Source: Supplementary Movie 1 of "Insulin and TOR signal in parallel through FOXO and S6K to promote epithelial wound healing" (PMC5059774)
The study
The authors use a laser to destroy one or a few cells in the epidermis of living, anaesthetised third-instar Drosophila larvae, film the wounds for hours, and test what insulin and TOR signalling do in healing.

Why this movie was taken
It is part of the basic description of wounds of several cells (about 3 to 6), with no signalling manipulation. Three panels, each with its own printed clock (minutes; negative is before wounding). A: dorsal epidermis with Src-GFP (green, cell membranes) and DsRed2-Nuc (red, nuclei), both driven by e22c-Gal4. B: a separate recording of a larva with DE-Cadherin-GFP (green, adherens junctions) and Sqh-mCherry (red, myosin II regulatory light chain), both under their own promoters. C: the red channel of B alone. The clocks start at -5 min (A) and -7 min (B, C); B and C end at 242 min, when A is black. Each frame is a projection of 57 confocal planes 0.28 µm apart. Scale bars 16 µm according to the caption.

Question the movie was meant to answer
After several epidermal cells are destroyed, what happens over time to the wound area, to the membranes of the cells around it, and to the distribution of E-cadherin and myosin II?

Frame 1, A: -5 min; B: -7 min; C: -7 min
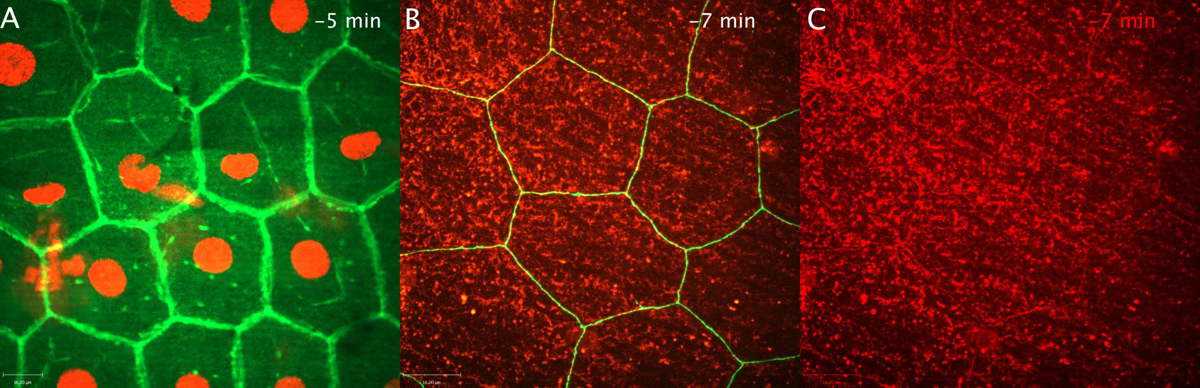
The larval epidermis is a single layer of large, flat cells that secretes the cuticle on its apical side and faces the haemolymph across a basal lamina. In the larva these cells grow by endoreplication without dividing, so a gap left by dead cells has to be closed mainly by neighbours that move, stretch or change shape. E-cadherin joins the cells in an apical belt of adherens junctions, and myosin II pulls on actin at the cortex. Killing several cells at once will test how the survivors redeploy both.

For now the sheet is intact and shows no sign of closing movements. Polygonal cells roughly 40 µm across fit together without gaps, and most show a single nucleus in view. E-cadherin forms thin, unbroken, fairly straight junctions that meet mostly at three-way vertices. Src-GFP marks broader borders, probably because the projection collapses sloping or overlapping lateral membranes. Myosin II lies in short filaments and puncta across the cell surfaces, with little enrichment at junctions and no cable. Its uneven level across the field may simply reflect tissue curvature or depth. One notched nucleus and the diffuse DsRed patches beside some borders are already present, so they cannot be wound responses; their origin is unclear.

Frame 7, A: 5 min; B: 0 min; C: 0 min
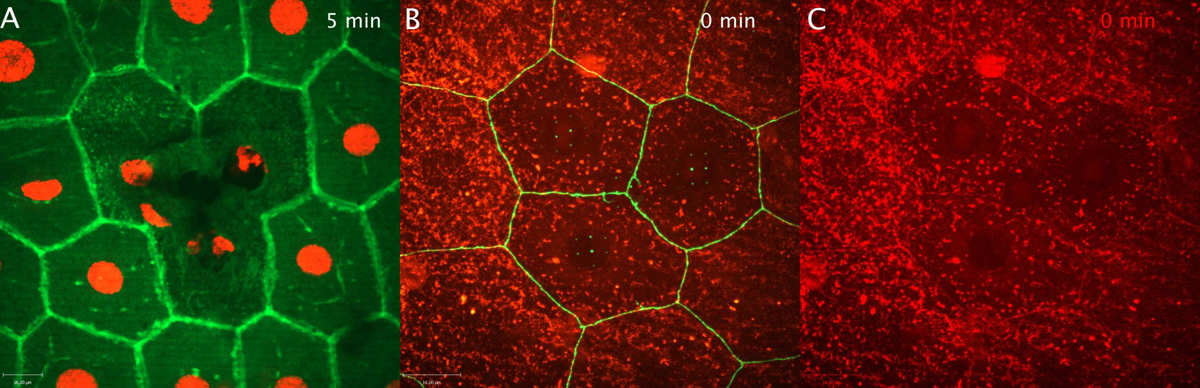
Three adjoining cells have been killed in each larva, but the surrounding sheet has neither sprung open nor begun to close. In the Src-GFP larva, the victims' nuclei have shrunk or broken up, and their shared membranes have largely disappeared around their common vertex. Borders with living neighbours persist, probably because each survivor keeps its own membrane.

In the E-cadherin larva, junctions remain almost continuous even between the damaged cells, apart from a small distortion near their shared vertex. Adhesion complexes therefore outlast the first injury, probably because dismantling them takes longer. Myosin II responds faster: its short filaments have largely vanished from the three targets, leaving scattered puncta, while neighbours keep their network. Filament disassembly or loss of cell contents could explain this. The bright dots inside these cells in the E-cadherin channel are probably laser marks.

Outer vertices have hardly moved, so there is little visible recoil; attachment to cuticle or basal lamina may hold the margin. Myosin has not yet formed a cable there.

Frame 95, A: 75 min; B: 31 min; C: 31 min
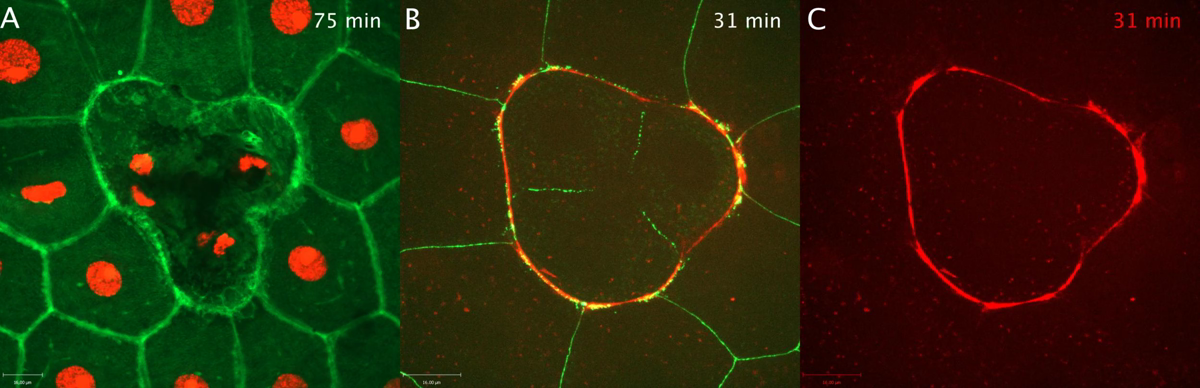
The surviving neighbours have turned the wound margin into a contractile edge. In the E-cadherin larva, myosin II lines nearly the whole margin by 10 min, then thickens unevenly while filaments fade from the neighbours' surfaces. Myosin is probably redeployed from the cortex, although display rescaling or bleaching may exaggerate the loss. Small breaks near some cell-cell contacts suggest that each neighbour builds its own segment, mechanically linked to the next through junctions. Tension fits the result: corners and inward kinks smooth out, but the enclosed area falls only modestly.

E-cadherin first disappears around the victims' shared vertex, leaving broken stubs between dead cells. Along the margin it becomes clumped and spiky, consistent with junction remodelling, while junctions between survivors persist.

In the Src-GFP larva, at 75 min on its separate clock, the lobes have rounded and narrowed. Hazy, ruffled membrane now lies inside the margin, clearest from about 50 min, probably neighbours extending over or under the debris.

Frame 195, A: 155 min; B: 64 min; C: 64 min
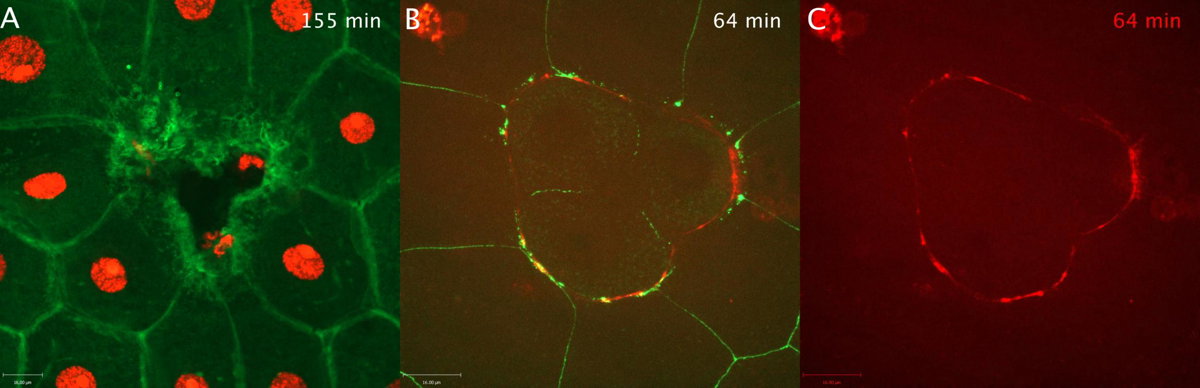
The surviving cells now spread membrane into the gap while the edge keeps creeping inward. In the Src-GFP larva, the smooth margin breaks into a frilled, branching fringe that advances from all sides, and the dark, uncovered part of the gap falls from about 1,300 to 600 µm², leaving a small triangle. The neighbours' nuclei shift by less than about 3 µm, so these cells are probably extending flat processes rather than migrating whole. Ring-like Src-GFP vesicles 2–3 µm across appear inside survivors along one side from about 90–115 min, probably internalised membrane. On another side, the dead cells' nuclear fragments smear and almost vanish as membrane arrives, perhaps displaced or engulfed; debris elsewhere persists.

In the E-cadherin larva, only at 64 min, the myosin cable thins and fragments, remaining strongest along one neighbour's edge, though bleaching could contribute to the dimming. E-cadherin at the margin breaks into clusters, many near survivor contacts. In fly embryos, too, E-cadherin falls along the wound perimeter and gathers where wound-edge cells meet (PMC6826034). The enclosed area still falls by about a tenth, so closure does not need a bright, continuous cable at this stage. Rounded mCherry-positive bodies that come and go are probably haemocytes.

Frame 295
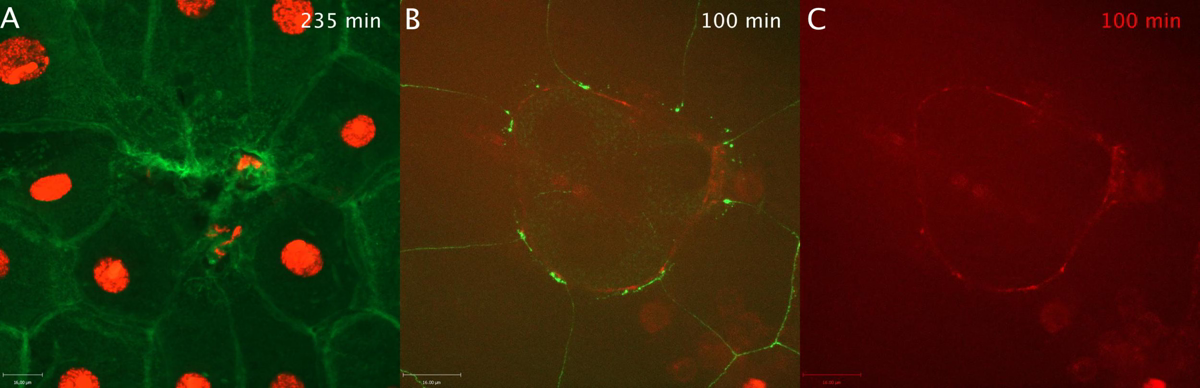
The surviving cells have nearly sealed the wound in the Src-GFP larva. Their fronts narrow the triangular gap to a slit by about 205 min and leave only a small opening near the debris by 235 min. The fringe recedes behind the fronts, and membrane condenses into lines where opposing cells meet; one such line continues inward from a contact between two survivors, so it is probably the start of a new cell border. Neighbouring nuclei still hold their places, supporting closure by spreading. Vesicles inside the survivors become fewer. Two clusters of nuclear debris persist, so removing the dead is not required for cover.

In the E-cadherin larva, only at 100 min, the enclosed area shrinks by about a sixth, to roughly 2,200 µm², slightly faster than before although myosin II has thinned to a faint line with puncta. The thickest myosin segment broadens into a loose mesh and shifts inward, leaving E-cadherin clusters behind. There, the contractile edge seems to be separating from old junction material. Stubs between dead cells fade further. Probable haemocytes pass through, especially around 73–82 min, but one stays beside the margin, perhaps adhering there.

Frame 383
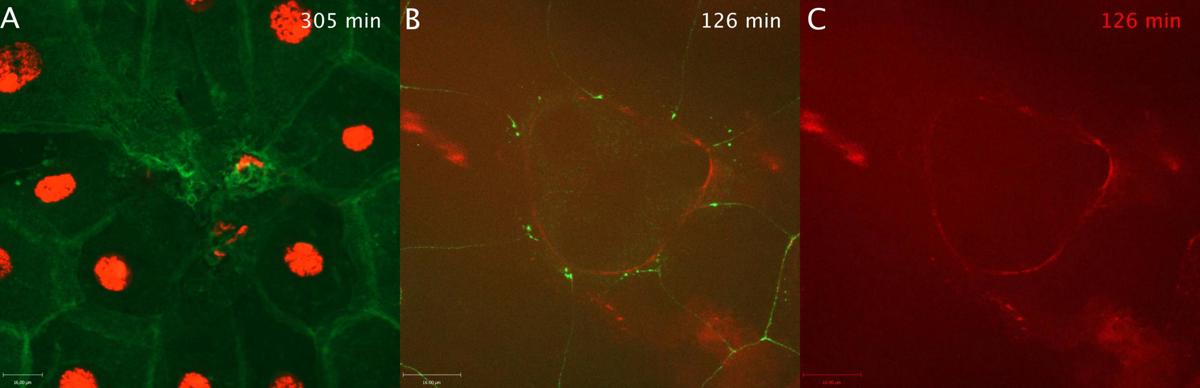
The surviving cells are rebuilding a contractile edge in the E-cadherin larva. Along its thickest side, the loose myosin II mesh compacts from about 109 min into a sharp, curved cable, while the rest of the margin becomes a smoother, more continuous line, still thin in places. The enclosed area shrinks by about a fifth, to roughly 1,750 µm², as this edge moves inward, faster than in the previous half hour. The cable therefore weakens and reforms, and may help closure alongside spreading. E-cadherin clusters remain near the old margin at the ends of survivor contacts, now more clearly behind the myosin, so the advancing edge has probably shed its original junctions. Haemocytes still pass; beaded streaks are probably single moving cells caught in successive planes.

In the Src-GFP larva, the last opening is no longer distinguishable. The condensed membrane line loosens into a network instead of sharpening, which weakens my guess of new borders; the survivors are probably still remodelling overlapping processes. Nuclear debris remains, one cluster wrapped in membrane.

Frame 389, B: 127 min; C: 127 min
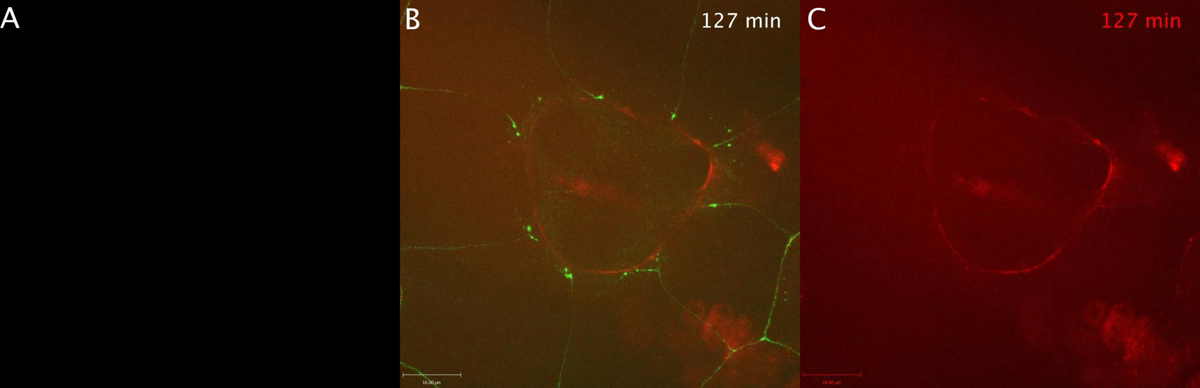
The epithelium does not measurably change in this one minute. In the E-cadherin larva, the myosin II cable keeps its thick, curved segment and thinner remainder, and E-cadherin clusters still sit just outside it at the ends of survivor contacts. Closure here is therefore a matter of tens of minutes.

The haemolymph side moves much faster. One mCherry-positive body beside the wound disappears, and a diffuse streak appears across the gap without disturbing the cable. It is probably a haemocyte passing beneath the epidermis, so this signal should not be read as new myosin in the closing cells. A rounded group further out stays put and may be attached.

The Src-GFP recording has ended. Its last view showed a gap covered by survivors but still with tangled membrane and nuclear debris, so it cannot show whether simple borders were later restored.

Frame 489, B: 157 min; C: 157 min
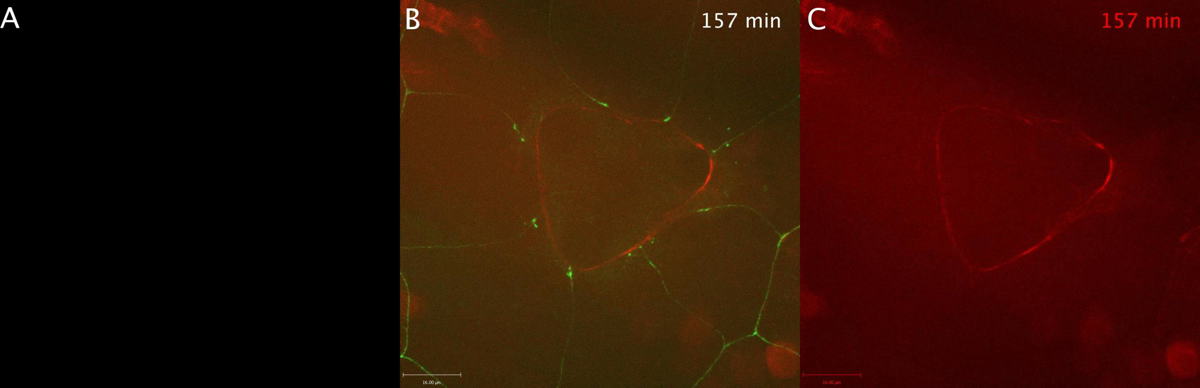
The survivors are pulling the wound edge taut around what is left of the dead cells in the E-cadherin larva. The rounded outline becomes a triangle with nearly straight sides, and the enclosed area falls by about a fifth, to roughly 1,450 µm². Each corner lies against one of three round dark discs in the E-cadherin background, about 8–12 µm wide, one per dead cell and visible since about 30 min. They are probably the remains of the dead nuclei. Straight sides between such fixed points suggest tension. The thickest, most curved myosin segment fits closely around one disc and hardly moves, so myosin level alone does not predict advance; that corner is probably obstructed by the remnant.

Junctions respond unevenly. On the side opposite that corner, E-cadherin clusters stay behind as myosin moves away. Along one flanking side, a short row of E-cadherin puncta lies directly on the myosin, and from about 140 min a thin E-cadherin line appears along the curved segment itself, so some survivors are probably carrying or rebuilding junctional material at the moving edge.

Probable haemocytes keep passing as clumps and single rounded cells. The outlying group has mostly dispersed, so any attachment was temporary.

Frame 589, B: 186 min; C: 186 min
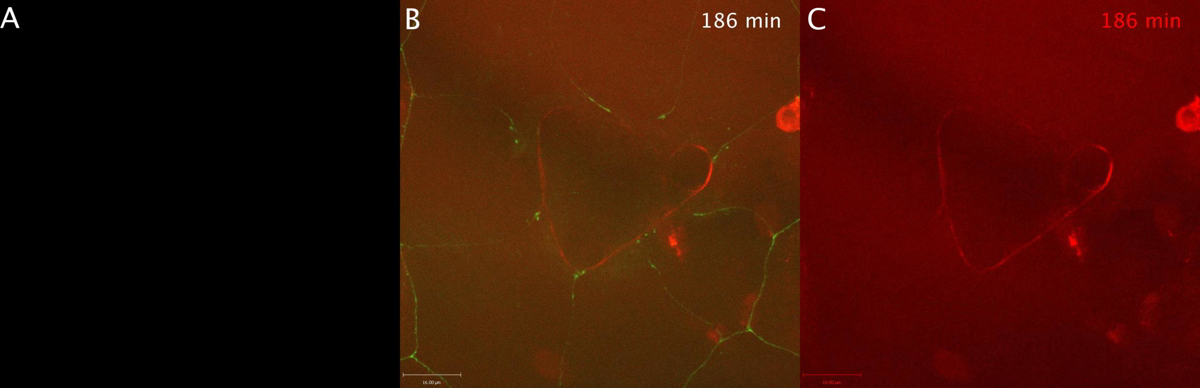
The survivors enclose one corner of the wound in the E-cadherin larva. By 177 min, a faint arc of myosin II crosses the narrow corner and joins the thick, curved segment there, enclosing a round patch about 12 µm wide that persists to 186 min. The patch coincides with the stationary dark disc of one dead cell, so neighbours on either side have probably met or bridged across the corner, closing their edge around a dead nucleus rather than around empty space. E-cadherin still forms a thin line on the thick segment, but none is clear along the new arc, so a mature junction across the bridge is not shown.

Elsewhere the edge barely advances; the enclosed area falls by less than a tenth. Myosin persists along two sides but fades along the third, where E-cadherin clusters at survivor contacts remain behind, so that edge has probably lost much of its cable, though dimming could contribute. The other two corners still rest on their discs, and obstruction by these remnants may help explain the slowdown.

Probable haemocytes pass in greater numbers, including a large clump near 180 min. One bright remnant stays near the edge, but contact with the wound is unproven.

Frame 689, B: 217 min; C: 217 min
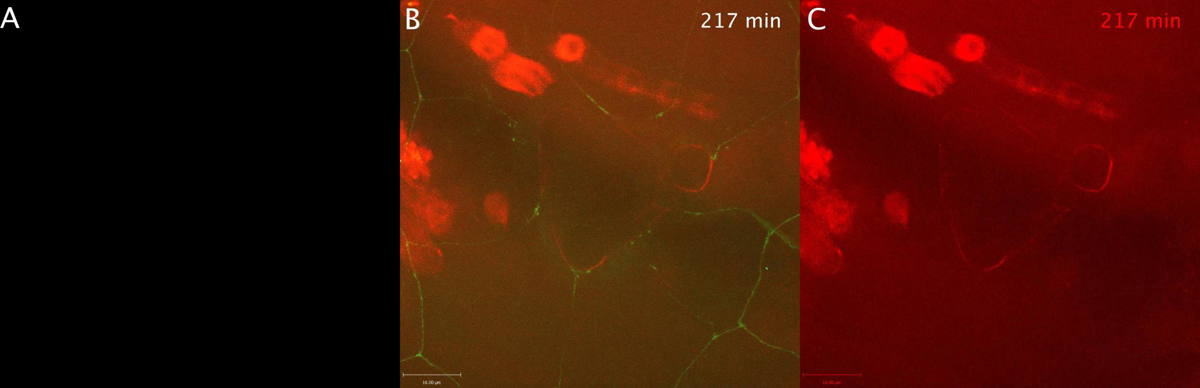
The survivors have separated the small corner ring more clearly from the main gap in the E-cadherin larva. The myosin II arc persists and its outer rim strengthens, making a nearly complete ring that pulls away from the adjoining edge of the main wound. Its width stays at about 12 µm, matching the dark disc inside it, and its position is fixed while haemocytes come and go. The simplest reading is a contractile collar held open by a dead nucleus, rather than a passing haemocyte or an empty hole, but no continuous E-cadherin junction seals the bridge.

The main opening shrinks by only about 5%. Its myosin falls to about a third along the flanking side that leads away from the ring, dims along the opposite side and is almost lost along the third, remaining clearest at the corner furthest along that flanking side. The ring dims much less, so bleaching alone cannot explain the loss; the main cable is probably disassembling before closure is complete. E-cadherin moves the other way: the contact between two survivors on the side opposite the ring now reaches the edge, and at the clearest myosin corner another contact forks into short arms along the margin, probably junction rebuilding.

Probable haemocytes gather in a changing cluster beyond the wound, many rounded with a dark centre, probably the nucleus. They do not line the margin, and the remnant near the edge disappears, so it was not lastingly attached.

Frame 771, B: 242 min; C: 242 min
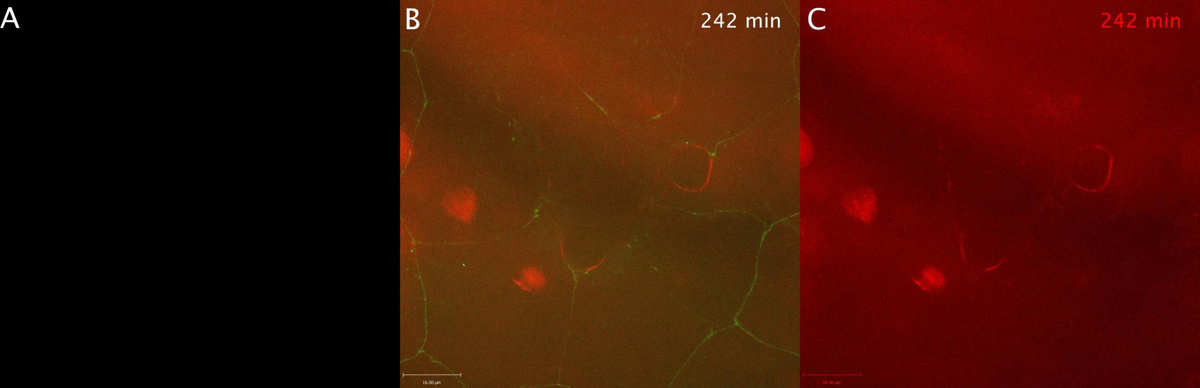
The survivors let the rest of the main wound's contractile edge fall apart before that opening visibly closes in the E-cadherin larva. Myosin II on the side opposite the ring thins to fragments, the flanking side that was already weak becomes undetectable over most of its length, and the bend at the corner furthest from it separates into two short segments on either side of an E-cadherin-marked survivor contact. The outline hardly moves. The corner ring, imaged under the same conditions, keeps most of its myosin and its 12 µm width around the dead cell's disc, so bleaching alone cannot explain the uneven loss. Probably each survivor disassembles its own cable segment, while the ring keeps pulling on an obstacle.

E-cadherin does not cross the main opening, but it is no longer simply left behind. The survivor contact opposite the ring still reaches the edge, the forked contact lies in the gap between the two myosin segments, and a very faint E-cadherin line now follows part of the ring. These are probably early steps in rebuilding junctions at the edge. Without a membrane marker, this larva cannot show whether thin processes already cover the gap, as they did in the Src-GFP larva.

The haemocyte cluster beyond the wound grows, then disperses, leaving a few probable haemocytes nearby; the aggregation was therefore temporary, with no lasting lining of the margin.

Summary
Larval epidermal cells form a single sheet, joined by E-cadherin and tensed by actomyosin, so survivors must cover a gap by changing shape. Three cells were killed in each of two larvae. Killed cells quickly lost shared membranes (Src-GFP larva) or myosin filaments (E-cadherin larva), with little recoil.

In the E-cadherin larva, neighbours lined the margin with myosin by 10 min and smoothed it by 31 min. The cable fragmented by 64 min and re-formed by 126 min, yet the outline shrank throughout, then straightened into a triangle by 157 min, with its corners on three dark discs, probably dead nuclei. A myosin ring closed around one disc from 177 min. By 242 min the main cable was mostly gone, without visible junctional closure.

In the Src-GFP larva, membrane entered the gap from about 50 min and formed a branching fringe by 155 min. The opening was tiny at 235 min and indistinguishable by 305 min. Neighbours' nuclei moved only about 5 µm, so the cells probably spread rather than migrated whole.

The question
Partly answered. After little recoil, the myosin-bounded area falls from about 3,450 µm² to 2,650 (64 min), 1,750 (126 min) and 1,450 (157 min), then stalls near 1,200–1,300 (217–242 min). Survivors' membranes become ruffled, advance from all sides and cover the gap (A, 155–305 min). Myosin II shifts from surface filaments to a discontinuous, changing margin cable, then is mostly lost except around one corner (B and C, −7, 64, 126 and 242 min). E-cadherin disappears between dead cells and clusters along the old margin, while survivor contacts largely persist; by 126 min myosin lies inside many clusters, and by 217 min some contacts reach the edge again. The movie does not show new junctions sealing the wound or prove that the cable drives closure. Membranes and myosin were filmed in different larvae, so their timing cannot be matched directly.

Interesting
First, myosin moves inward while E-cadherin clusters stay behind (64–157 min), and later some E-cadherin contacts catch up (203–242 min). The edge may shed its old junctions, pull through other attachments, then rebuild. The separation is clear, the mechanism uncertain. In fly embryos E-cadherin also leaves the wound perimeter and gathers where edge cells meet (PMC6826034). Imaging E-cadherin with α-catenin, an integrin and a membrane marker would test it, as would cutting the cable and measuring recoil.

Second, the edge stalls when its corners rest on the three discs, and the lasting 12 µm ring fits one of them. Dead nuclei may obstruct the contractile edge; I am fairly confident of the match, less of the cause. A nuclear marker with myosin, optical cross-sections and laser cuts of the ring would test it.

Third, probable haemocytes pass and briefly gather without lining the margin, and nuclear debris outlasts visible coverage in the Src-GFP larva. In larvae, circulating haemocytes can adhere to wounds, spread and take up debris (PMC8728012), but that is not seen here. Coverage may not require complete debris clearance, and haemocytes may be dispensable for it. I am fairly sure of the former, unsure of the latter. Haemocyte-specific labelling would confirm identity; ablating them would test their effect on debris and closure time.

